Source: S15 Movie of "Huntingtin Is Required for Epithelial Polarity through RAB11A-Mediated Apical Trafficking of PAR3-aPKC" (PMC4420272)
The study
The authors ask what huntingtin (HTT), the protein mutated in Huntington disease, does in epithelial cells, using mouse mammary gland and 3-D cultures, including MDCK (canine kidney) cells that grow in Matrigel into hollow balls called cysts or acini.

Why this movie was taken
It belongs to a live-imaging set comparing forms of the small GTPase RAB11A in control and HTT-depleted cysts. Here HTT is knocked down by a stable shRNA (shHTT2) and the cells were transfected with GFP-tagged RAB11A-Q70L, the constitutively active form. Four-day cultures were given FM4-64, a lipophilic dye that labels membranes and endocytic vesicles, for 30 min before imaging. One greyscale panel, without labels, clock or scale bar; it is presumably the FM4-64 channel, but this is not stated. Spinning-disk confocal, maximum projection of 50 planes (0.6 µm apart in the caption, 1 µm in the methods). Stacks were taken every 5 min for 2 h, but the file has only 4 frames, so their real times are unsure.

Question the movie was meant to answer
Where is the dye in an HTT-depleted cyst expressing RAB11A-Q70L, and does its distribution change over time?

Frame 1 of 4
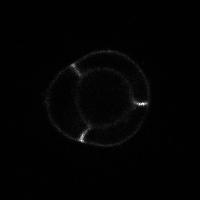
This MDCK cyst is a small closed epithelium: the cells' basal membranes face Matrigel, their lateral membranes join neighbours, and their apical membranes enclose a fluid-filled lumen. In other MDCK work, RAB11A-positive recycling endosomes carry apical proteins such as podocalyxin to the site where the lumen opens, and HTT has been linked to RAB11 activation. Here HTT is depleted while RAB11A-Q70L stays locked in its GTP-bound form, so the experiment asks whether active RAB11A, acting downstream, can support membrane traffic when HTT is scarce.

The cyst is already polarised around a single open lumen, bounded in this view by three cells meeting at three lateral contacts. The signal, presumably FM4-64, is strongest along those contacts, weaker on the basal surface and faintest on the apical membrane. Each contact holds two apposed membranes, which probably accounts for part of its brightness, though the contacts differ from one another. Dye arriving from the medium should reach basal and lateral membranes first, because tight junctions block its spread to the apical side. The faint apical label could therefore reflect transcytosis of endocytosed dye, or some leakage. The cytoplasm is dark, with no distinct labelled vesicles, and one frame cannot show whether dye is moving.

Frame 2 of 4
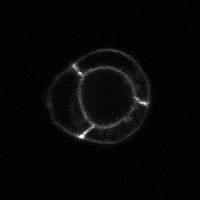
The apical membrane is gaining label faster than the rest of the cell surface, so membrane carrying the dye is probably reaching the lumen side. In frame 1 the apical membrane was the faintest. Now it outlines the whole lumen, in all three cells, at about twice the brightness of the basal membrane. Apical label has risen four- to fivefold while basal label has only about doubled, and the lateral contacts remain strongest, so a uniform rise in brightness would not explain the change, although a change in focal level could contribute.

If this is FM4-64, the pattern fits basolateral uptake followed by transcytosis, plausibly through RAB11A-positive recycling endosomes kept active by Q70L despite HTT depletion. The cytoplasm is no longer uniformly dark: one cell has a bright patch directly beneath its apical membrane, and the widest cell a faint strip in the same place. These could be dye-filled endosomes gathering below the lumen, but no single vesicle can be followed, so the route is inferred. Paracellular leakage remains possible: FM4-64 barely fluoresces in water, so the dark lumen does not exclude it. The three-cell arrangement and open lumen persist, so the relabelling occurs without any obvious loss of polarity.

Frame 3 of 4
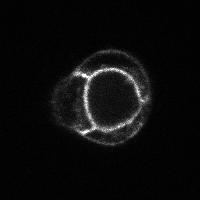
Apical label now dominates the cyst's free surface. All three cells outline the lumen almost as brightly as their strongest lateral contacts, having more than doubled their apical label since frame 2. Their basal membranes have not lost label; they have brightened by a third to nearly twofold, partly through haze, and so fall behind, most clearly in the cell with the widest, blurred outer edge, where the apical side is about five times brighter. Total label has also roughly doubled. If the display scale is constant, the cyst is still taking up dye rather than only moving an early dose from one side to the other. The unequal gains argue against a general brightness increase, though a tilt or focal change could explain the basal blurring.

If this is FM4-64, continued basolateral endocytosis and apical delivery would fit, with Q70L probably keeping recycling endosomes active. The haze has grown, notably beneath the apical membrane of the widest cell and in the cell with the brightest basal edge. This could be unresolved vesicles, but no carrier can be followed, and leakage past tight junctions remains possible. One lateral contact has dimmed and shortened to a stub as the lumen comes to lie closer to that side. The outer contour dips at the other two contacts, yet the lumen stays open at similar size, so apical enrichment has not visibly enlarged it.

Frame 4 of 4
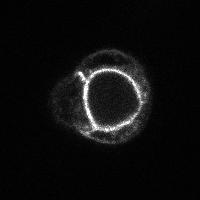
The cyst's label is now concentrated on the apical membrane, and two of the lateral contacts are losing their share. All three cells outline the lumen in a brighter, more continuous band, most clearly the widest cell, where the apical side is about eight times brighter than the basal. One lateral contact has dimmed by about a third, another is only a stub beside the lumen, and the third stays bright, though shorter and tilted. Basal label is about as strong as in frame 3 in two cells and slightly weaker in the widest, but its edge is more blurred and stands out less from the haze.

If this is FM4-64, the cells are probably still internalising basolateral membrane and delivering it apically, plausibly through Q70L-active recycling endosomes. Total label has risen much less than in the earlier intervals, so uptake may be levelling off, although the brightest apical points reach the top of the display range and hide some gain. Simple leakage past tight junctions would tend to even out the two surfaces, although densely folded apical microvilli could still look brighter. Bleaching cannot explain the apical gain, but cell movement or focal drift could hide contacts. Haze has increased beside the lumen in two cells, without traceable carriers. The lumen stays open at much the same size, so HTT-depleted cells here keep apical polarity; attributing that to Q70L needs the comparison cysts.

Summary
This MDCK cyst is a closed epithelium in which three visible cells separate an apical, lumen-facing membrane from basolateral membrane reached first by dye in the medium. Across four frames the label, presumably FM4-64, builds up on the apical side. In frame 1, lateral contacts are strongest and apical label is slightly below basal. Apical label is about twice basal in frame 2, two to five times in frame 3, and three to eight times in frame 4, depending on the cell. Basal label does not fall over the movie: it about doubles by frame 2, rises less in frame 3 and then levels off. Total label rises about fivefold, so if the display scale is constant the cyst was still taking up dye. If the file samples the whole recording, this took up to about 2 h, but frame times are unknown.

Basolateral endocytosis followed by apical delivery best fits this order. Recycling endosomes kept active by RAB11A-Q70L could provide the route despite HTT depletion, but no carriers are resolved. Haze appears beneath the apical membrane in frame 2 and increases afterwards. Lumen area stays within about 5%, so polarity persists.

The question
Largely answered for distribution. The dye begins mainly on lateral contacts, with weaker basal label (frame 1), and becomes concentrated on the apical membrane (frames 2 to 4). The much faster apical gain argues against uniform brightening, and bleaching cannot produce it.

The study's companion movies, one cyst each, support a rescue. A control cyst and a control cyst expressing Q70L also end with a bright ring around one lumen. The HTT-depleted cyst with wild-type RAB11A keeps its strongest label on cell-cell contacts through its last frame. The untransfected HTT-depleted cyst and the one with inactive RAB11A-S22N show diffuse or contact-dominated label and no single sharply ringed lumen. Their different architecture makes a strict comparison difficult.

The movie does not establish the route or rate: the channel is presumed, GFP is not shown, and leakage remains possible. The dark lumen also suggests a thin section rather than a full projection, so focal drift could contribute to lateral losses and basal blurring. Several cysts per condition are needed.

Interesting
First, the three contacts change unequally: the brightest in frame 1 is a dim stub by frame 3, while the dimmest becomes and stays the brightest. Neighbouring cells may differ in lateral endocytosis or Q70L level. Confidence is low, because tilt could hide contacts. Measure each contact in full stacks against GFP per cell.

Second, the outer surface dips at two contacts by frame 3, and the lumen comes to lie closer to the third, where the epithelium looks thinner. This could mean lateral shortening, raised contractility or cyst rotation. The shape change is fairly clear in this section; its cause is uncertain. Test with 3-D segmentation, myosin imaging, a ROCK inhibitor and undyed cysts.

Third, haze beside the apical membrane starts in frame 2 as a patch in one cell and spreads in frames 3 and 4, possibly unresolved endosomes retaining dye. The control cyst develops similar haze around its lumen, so it need not come from Q70L or HTT loss. Confidence is low to moderate, since out-of-focus membrane could look similar. Image it at higher resolution with GFP-RAB11A, then block endocytosis with a dynamin inhibitor; a dextran leakage test would check the junctions.

